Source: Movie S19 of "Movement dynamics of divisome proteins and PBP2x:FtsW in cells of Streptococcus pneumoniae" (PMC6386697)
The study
The authors use TIRF and single-molecule TIRF microscopy in live, ovoid S. pneumoniae cells to follow FtsZ, which forms rings of filaments or bundles at division sites, and to compare its motion with that of the septal cell-wall synthesis proteins bPBP2x and FtsW.

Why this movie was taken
It belongs to experiments that perturb FtsZ GTPase activity. The cells carry a zinc-inducible copy of ftsZ(D214A), a mutant form defective in GTPase activity, which is overexpressed. The single greyscale channel most likely shows FtsZ-sfGFP (brighter = more labelled FtsZ near the imaged surface); cell outlines are not shown. The movie was identified from its file number and the figure legends; its own caption was not available, so the exact strain (probably FtsZ-sfGFP with untagged FtsZ(D214A) overexpressed) is not certain. One panel, 120 frames, printed clock 0 to 119 s, about 1 s per frame. A scale bar is drawn but its length is not given.

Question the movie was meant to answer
How, if at all, does FtsZ move in cells overexpressing this GTPase-defective FtsZ?

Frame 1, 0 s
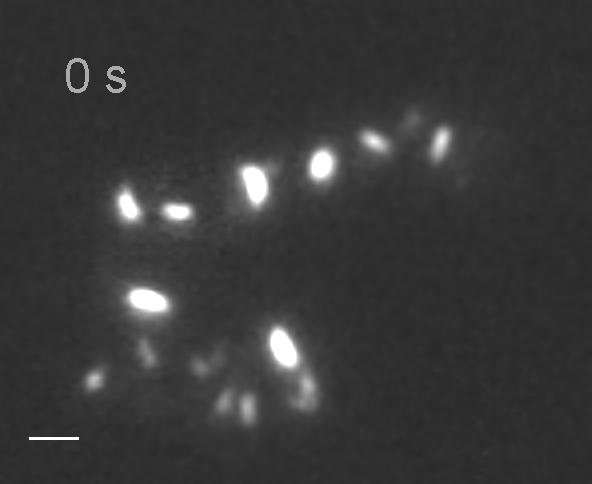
In these pneumococci, FtsZ, the bacterial tubulin homologue, has gathered into discrete short bands and patches, most likely at division sites, although without cell outlines their place in each cell is inferred. FtsZ normally binds GTP and polymerises into membrane-tethered filaments. GTP hydrolysis destabilises the subunits, so filaments gain subunits at one end and lose them at the other. This treadmilling moves filaments around the division ring while individual subunits stay put. In pneumococcus, other work shows that FtsZ treadmilling organises nascent rings, whereas bPBP2x and FtsW move with septal wall synthesis, largely independently of it.

The experiment overexpresses FtsZ(D214A), which should co-assemble with native FtsZ and slow subunit turnover. If hydrolysis drives the motion, labelled filaments should slow or stall.

At the start, FtsZ still assembles and localises: an arc of separate bands probably marks a chain of cells, and several bands are compact and intense, while a lower group holds fainter, broken patches. The faint ones could be sparse or nascent assemblies, or rings partly beyond the thin TIRF layer. The brightest bands are saturated, which could hide movement inside them, so the dimmer patches may be more revealing. One frame cannot yet tell whether any filaments are moving.

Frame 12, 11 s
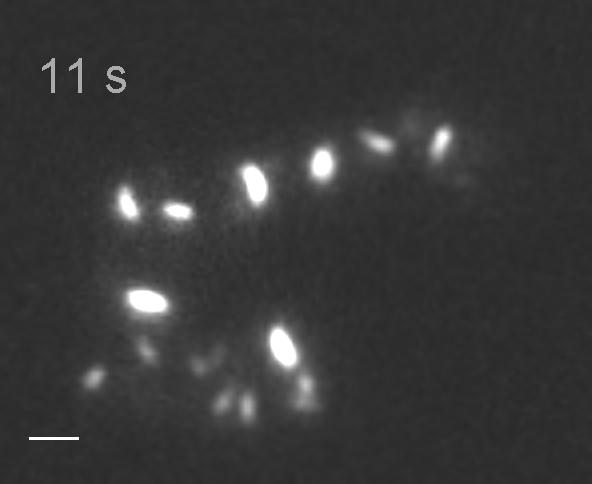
FtsZ kept all its assemblies in place over these 11 s, and no patch travelled from one end of a division site to the other. The strong bands in the arc and lower group held their positions, lengths and orientations. In pneumococci with normal FtsZ, filaments treadmill in nascent rings at roughly 30 nm/s (PMC8687745). That would carry them about a third of a micrometre in this time, a sizeable part of a cell's width, so a moving filament should have shown up at least in the dimmer sites.

Two unsaturated sites did rearrange. The dim fifth chain band shifted along its own axis by roughly 0.1 µm, taking the scale bar as 1 µm, as its size in companion movies suggests. The sparse bar beneath one strong lower band drew FtsZ from its far end toward its middle. Both shifts are small but clear of frame-to-frame flicker. They could be residual turnover in polymers that mix native and mutant subunits, or filaments sliding or tilting.

The overall stability fits impaired GTP hydrolysis, though mature rings with many overlapping filaments could also look still, and saturation hides motion inside the brightest bands.

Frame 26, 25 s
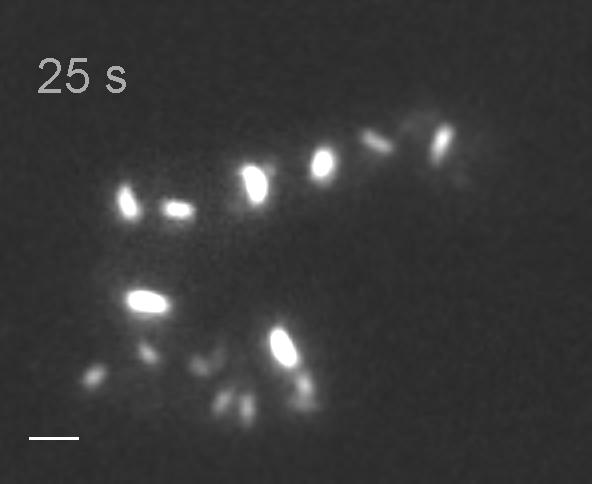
FtsZ holds its assemblies in place. After 25 s, the bands in the chain and lower group still keep their positions and orientations, and the faint paired patches remain in register. At the reported normal speed of about 30 nm/s, a filament would by now have covered roughly 0.75 µm, close to a cell's width, so the lack of travel at the dim, unsaturated sites is stronger evidence that treadmilling is slowed or stalled, probably because mutant subunits hinder hydrolysis-driven disassembly.

The polymer is not inert, and the amount of visible FtsZ changes differently from site to site. The fifth chain band loses about a fifth of its peak signal and evens out, so its earlier shift did not continue as directed travel. Over the same seconds the sparse bar beneath one strong lower band becomes shorter and about a fifth brighter. Between the last two sites of the chain, a weak patch of FtsZ spreads into a faint arc. The dim shoulder beside the saturated third chain band, present from the start, fades slightly and recovers by 23 to 25 s. Local exchange of subunits, or FtsZ shifting within the TIRF layer, could produce each of these.

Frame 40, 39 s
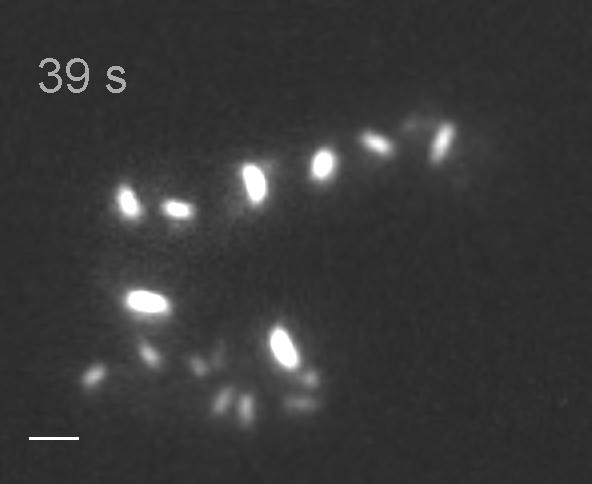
FtsZ is reorganising one sparse assembly while most division sites stay in place. Just beyond the end of the strongly labelled lower band, FtsZ was a patch with a diffuse tail. Over about 10 s the patch tightened into a spot, brightest near 31 s, and the tail sharpened into a short bar. By 37 to 39 s the two were separate, with the spot dimmer and shifted sideways by a small fraction of the neighbouring band's length. Filaments here are probably still losing, gaining or rearranging subunits, though tethered filaments drifting or rotating, or FtsZ moving through the TIRF layer, could look the same. One small shift is not evidence of treadmilling.

The fifth chain band does the opposite: it gains more than a third in signal without leaving its site, so net recruitment of FtsZ probably continues there. By now the last chain band has also crept about 0.1 µm longer at one end since the start, some ten times slower than normal treadmilling, while its other end holds. That is growth or brightening at one end, not a filament in transit.

Elsewhere the saturated bands and the adjacent dim pair show no directed travel, and the faint arc near the chain's end becomes more uneven. Most FtsZ therefore still appears stalled, with local gain, loss and rearrangement at the unsaturated sites.

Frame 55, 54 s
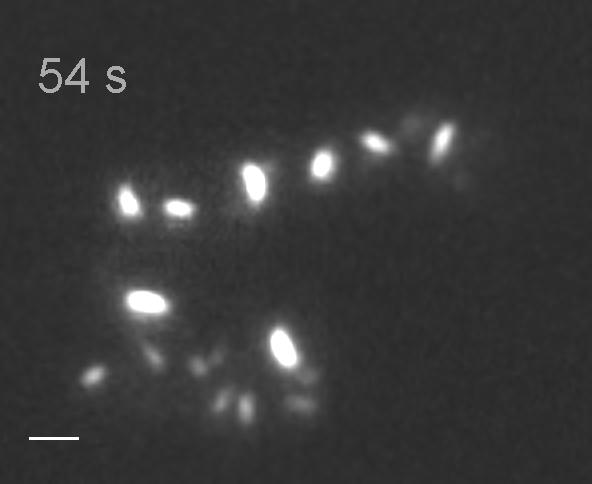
FtsZ at one sparse division site is spreading along its axis as it fades, while the dense assemblies stay fixed. From about 46 s the short band just beneath the strongly labelled lower band loses roughly a third of its peak signal but lengthens by about half, extending at both ends, with its brightest part now slightly toward the end farther from that neighbour. Its total signal falls only by about a fifth, so redistribution of FtsZ along the site accounts for much of the dimming, with some net loss. Filaments may be sliding apart or exchanging subunits, but a tethered filament tilting within the TIRF layer would look similar. Uniform photobleaching is unlikely, because the isolated dim band nearby keeps its brightness.

The small spot that had separated beyond the other strong lower band also dims and blurs without travelling onward, while its partner bar stays in place. The earlier rearrangement was therefore probably local turnover or a change in depth, not the start of directed treadmilling.

Chain sites keep their positions and orientations. FtsZ motion still looks strongly suppressed overall, with slow exchange probably persisting where polymer is scarce.

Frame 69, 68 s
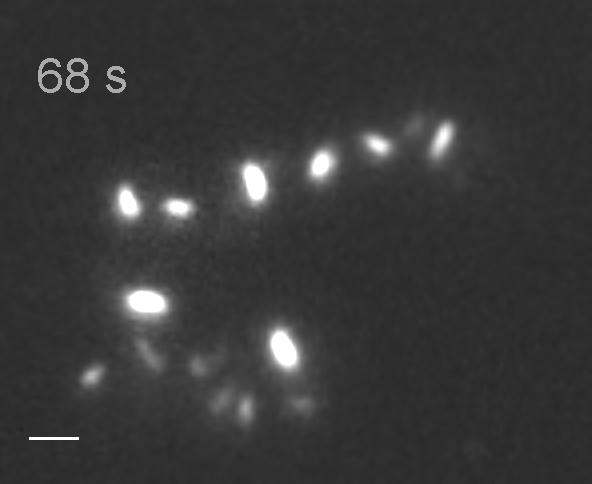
FtsZ is still exchanging or rearranging at the sparse sites, while the dense assemblies stay in place. The band beneath the strongly labelled lower band keeps lengthening. From about 63 s its FtsZ extends further back toward that neighbour, and by 66 to 68 s it forms a longer, more even bar whose far end has hardly moved. Its total signal stops falling and begins to rise. Subunits may be adding at the near end without matching loss at the other, which would be growth rather than a treadmilling filament in transit. A tethered filament tilting back into the TIRF layer would look similar.

The spot beyond the other strong lower band is lost in place by about 66 s, and its partner bar becomes slightly dimmer at an unchanged length. One member of the faint pair between the two strong bands also weakens, as does one of the faint lower patches, which becomes more diffuse. These losses cluster around that strong band, so a local change in depth could contribute, but the lengthening bar shows that FtsZ is not simply fading everywhere. Chain bands keep their positions and orientations, so suppression appears strong but incomplete.

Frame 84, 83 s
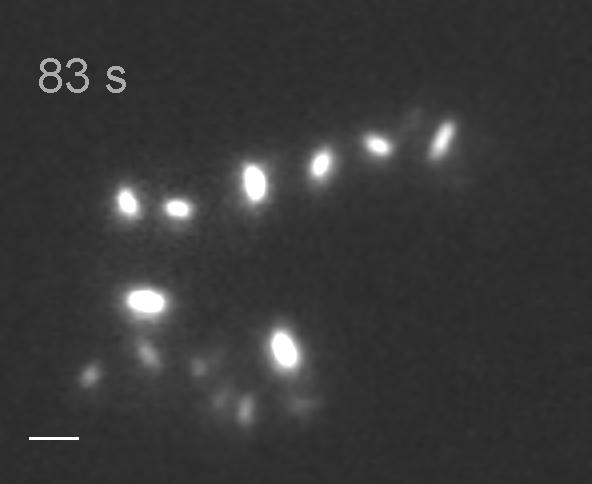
FtsZ continues to fluctuate in place at the sparse sites, while the dense assemblies stay anchored. The bar beneath the strongly labelled lower band shortens from both ends by 83 s, with its signal gathered around the middle and the side nearer that neighbour. It gains nearly a fifth in total signal as it does so. Reversible subunit exchange, filament sliding and bundling, or tilting through the TIRF layer could each do this, and none requires treadmilling.

The isolated dim band loses about a quarter of its signal within a few seconds, from about 76 s, and turns slightly as it dims. The faint arc near the chain's end first brightens to about 76 s, then fades. Such abrupt changes do not look like bleaching. Both strong lower bands become a little broader and shorter over this period, so some cells or the focus probably shift relative to the TIRF layer, which could account for part of the dimming. Local loss of FtsZ remains possible.

At about 30 nm/s, a filament would have moved some 0.45 µm in this interval. No assembly shows such sustained travel, which supports strong suppression of treadmilling.

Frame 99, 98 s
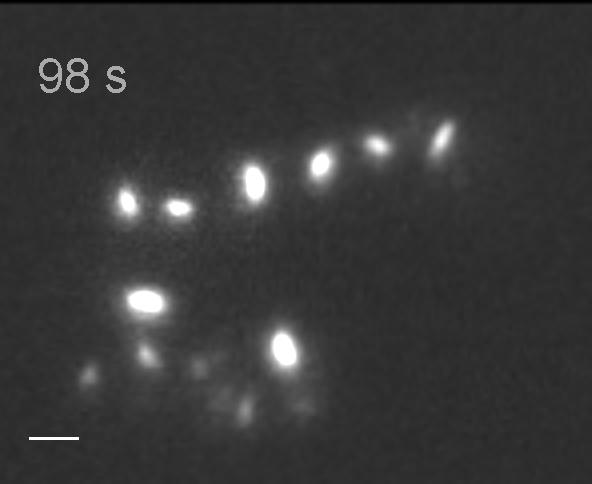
FtsZ is accumulating at one sparse site while the dense assemblies stay in place. The bar beneath the strong lower band gains about a quarter in total signal and draws in at both ends, so by 98 s it is clearly brighter and gathered nearer its middle, without the bar moving away. Subunits or short filaments have probably collected there, although tilting deeper into the TIRF layer would look alike.

Over these 15 s, about 0.45 µm of travel at the normal treadmilling speed, every chain band and both strong lower bands keep their place and orientation, and no patch crosses a division site.

Other sites do not change in step. Several faint lower patches and the fifth chain band weaken slightly, and the saturated core of the first shrinks a little, but the fourth chain band regains most of the signal it had lost over the previous half minute. Uniform bleaching therefore does not explain the pattern. Local gain and loss of FtsZ, or different small changes in depth from cell to cell, fit better. Local rearrangement thus seems to persist without becoming directed motion.

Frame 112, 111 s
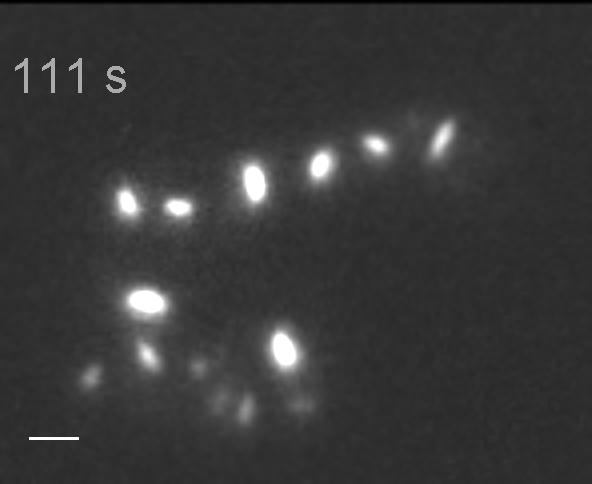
FtsZ keeps accumulating at the sparse bar beneath the strong lower band. Between 98 and 111 s its total signal rises by about a quarter, while its length, a little under 0.6 µm if the scale bar is 1 µm, and its position barely change. Growth in brightness along the whole bar, rather than movement of one end, suggests that filaments are being added or bundled side by side, or that the site is tilting deeper into the TIRF layer. It is not what a treadmilling filament in transit would do.

All the chain bands and both strong lower bands keep their positions, orientations and nearly their lengths over these 13 s, time enough for about 0.4 µm of normal treadmilling.

The isolated dim band recovers slightly, so bleaching is unlikely to explain its earlier loss. The faint paired patches become a little more equal without exchanging places. With GTP hydrolysis presumably impaired, FtsZ still holds its assemblies together and changes in amount locally, but shows no sustained directional movement.

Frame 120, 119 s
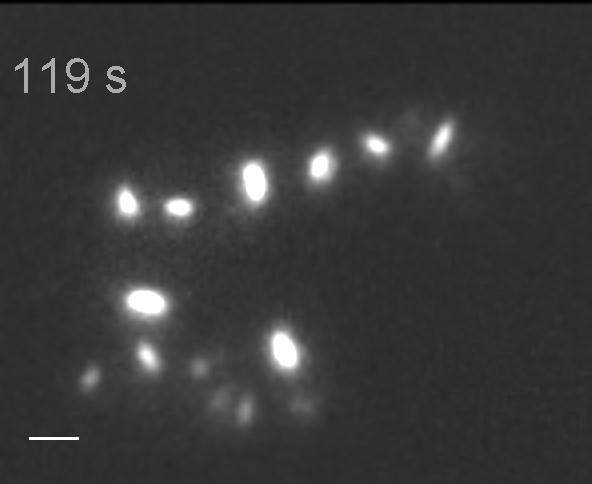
FtsZ ends the movie still anchored at its division sites. Over the last 8 s, the chain bands and both strong lower bands keep their places and orientations. The third chain band gains slightly at one end of its saturated core, either a small local gain of FtsZ or a change in depth within the TIRF layer. The sparse bar beneath the strong lower band brightens by roughly another tenth at unchanged length and position, so FtsZ is still collecting there without moving on.

At about 30 nm/s, a filament could have travelled some 3.6 µm in 119 s, probably more than once around the division ring, yet no patch shows sustained travel. In the companion movie of FtsZ-sfGFP cells without the mutant, patches in nascent rings repeatedly sweep across a site at about this speed, so such motion would have been visible at the unsaturated sites here. This fits mutant subunits blocking hydrolysis-driven turnover while leaving assembly intact. The dense bands are less informative: mature rings in that companion movie also look nearly static, and saturation could hide movement inside them.

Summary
FtsZ polymerises on GTP into membrane-tethered filaments that mark division sites. GTP hydrolysis normally lets filaments treadmill, gaining subunits at one end and losing them at the other. FtsZ(D214A) should co-assemble with native FtsZ and hinder this turnover.

From 0 to 119 s, FtsZ stayed assembled and the dense bands in the chain and lower group kept their positions and nearly their orientations, apart from small shifts. Unsaturated assemblies changed in place. Beyond one strong lower band, a patch with a tail split into a spot and a bar by 37–39 s, and the spot was lost by about 66 s. Beneath the other strong lower band, a short bar brightened to about 40 s, spread and faded from about 46 s, was longest at about 64–72 s, then shortened and brightened steadily, ending at about twice its starting signal. In the chain, the fifth band dimmed, then gained more than a third between 25 and 39 s, and the last band lengthened slightly at one end. Several faint patches around the other strong lower band dimmed. Summed signal stayed within about 5%, so uniform bleaching is not apparent, though display scaling cannot be excluded. FtsZ therefore appears able to assemble and rearrange locally without sustained directional movement, although changes in depth within the TIRF layer, suggested by broadening of both strong lower bands from about 65 to 90 s, could mimic some rearrangements.

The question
FtsZ shows no sustained directional movement here; it stays at its sites and changes locally in amount. Followed along each unsaturated site through all 120 s, the signal shows no track crossing a division site, although filaments at about 30 nm/s could have covered about 3.6 µm. The same tracing of nascent rings in the companion movie of FtsZ-sfGFP without the mutant (Movie S1) shows repeated sweeps at about 30 nm/s. If the scale bar is 1 µm, the centre of signal wanders by only about 0.02–0.07 µm at unsaturated sites here, against 0.1–0.3 µm in those nascent rings. This fits strong suppression of treadmilling by the GTPase-defective mutant. In a reconstituted system, FtsZ(D212G), another GTPase mutant, likewise forms rings that do not rotate (PMC7320174).

The movie answers the question largely, but not alone. That companion is not a matched control that overexpresses normal FtsZ, the strain here is not certain, the sparse sites may not all be nascent rings, and mature rings look nearly static even without the mutant. Saturation hides motion inside the brightest bands, and drift of a few nm/s cannot be excluded.

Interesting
1. One sparse site gains FtsZ while nearby patches fade: the bar beneath the strong lower band roughly doubles in signal, mostly after 65 s, and from about 95 s does so at constant length. A young ring may still recruit subunits or bundle filaments despite impaired turnover, or it may have tilted into the TIRF layer. Confidence: high in the gain, low in the cause. Test: photobleach this site and measure recovery, with depth-resolved imaging.

2. Dense sites look more stable than sparse ones, but not inert: the fourth chain band lost and regained signal, and the fifth went from dim to saturated. Bundling may stabilise FtsZ, or mutant content may differ between sites; saturation could also create the contrast. Confidence: low to moderate. Test: repeat with unsaturated exposure, two-colour native and mutant FtsZ, and single-molecule lifetimes.

3. Neighbouring chain bands point in very different directions; the second lies within about 30° of the chain's line, whereas pneumococcal septa normally cross the cell's long axis. The study's supplement reports aberrant planes of wall synthesis when FtsZ(D214A) is overexpressed, so FtsZ may be misoriented, or the bands may belong to differently turned or separate cells. Confidence: high in the orientations, low to moderate in misplacement. Test: add cell outlines and a fluorescent D-amino acid, with and without zinc.

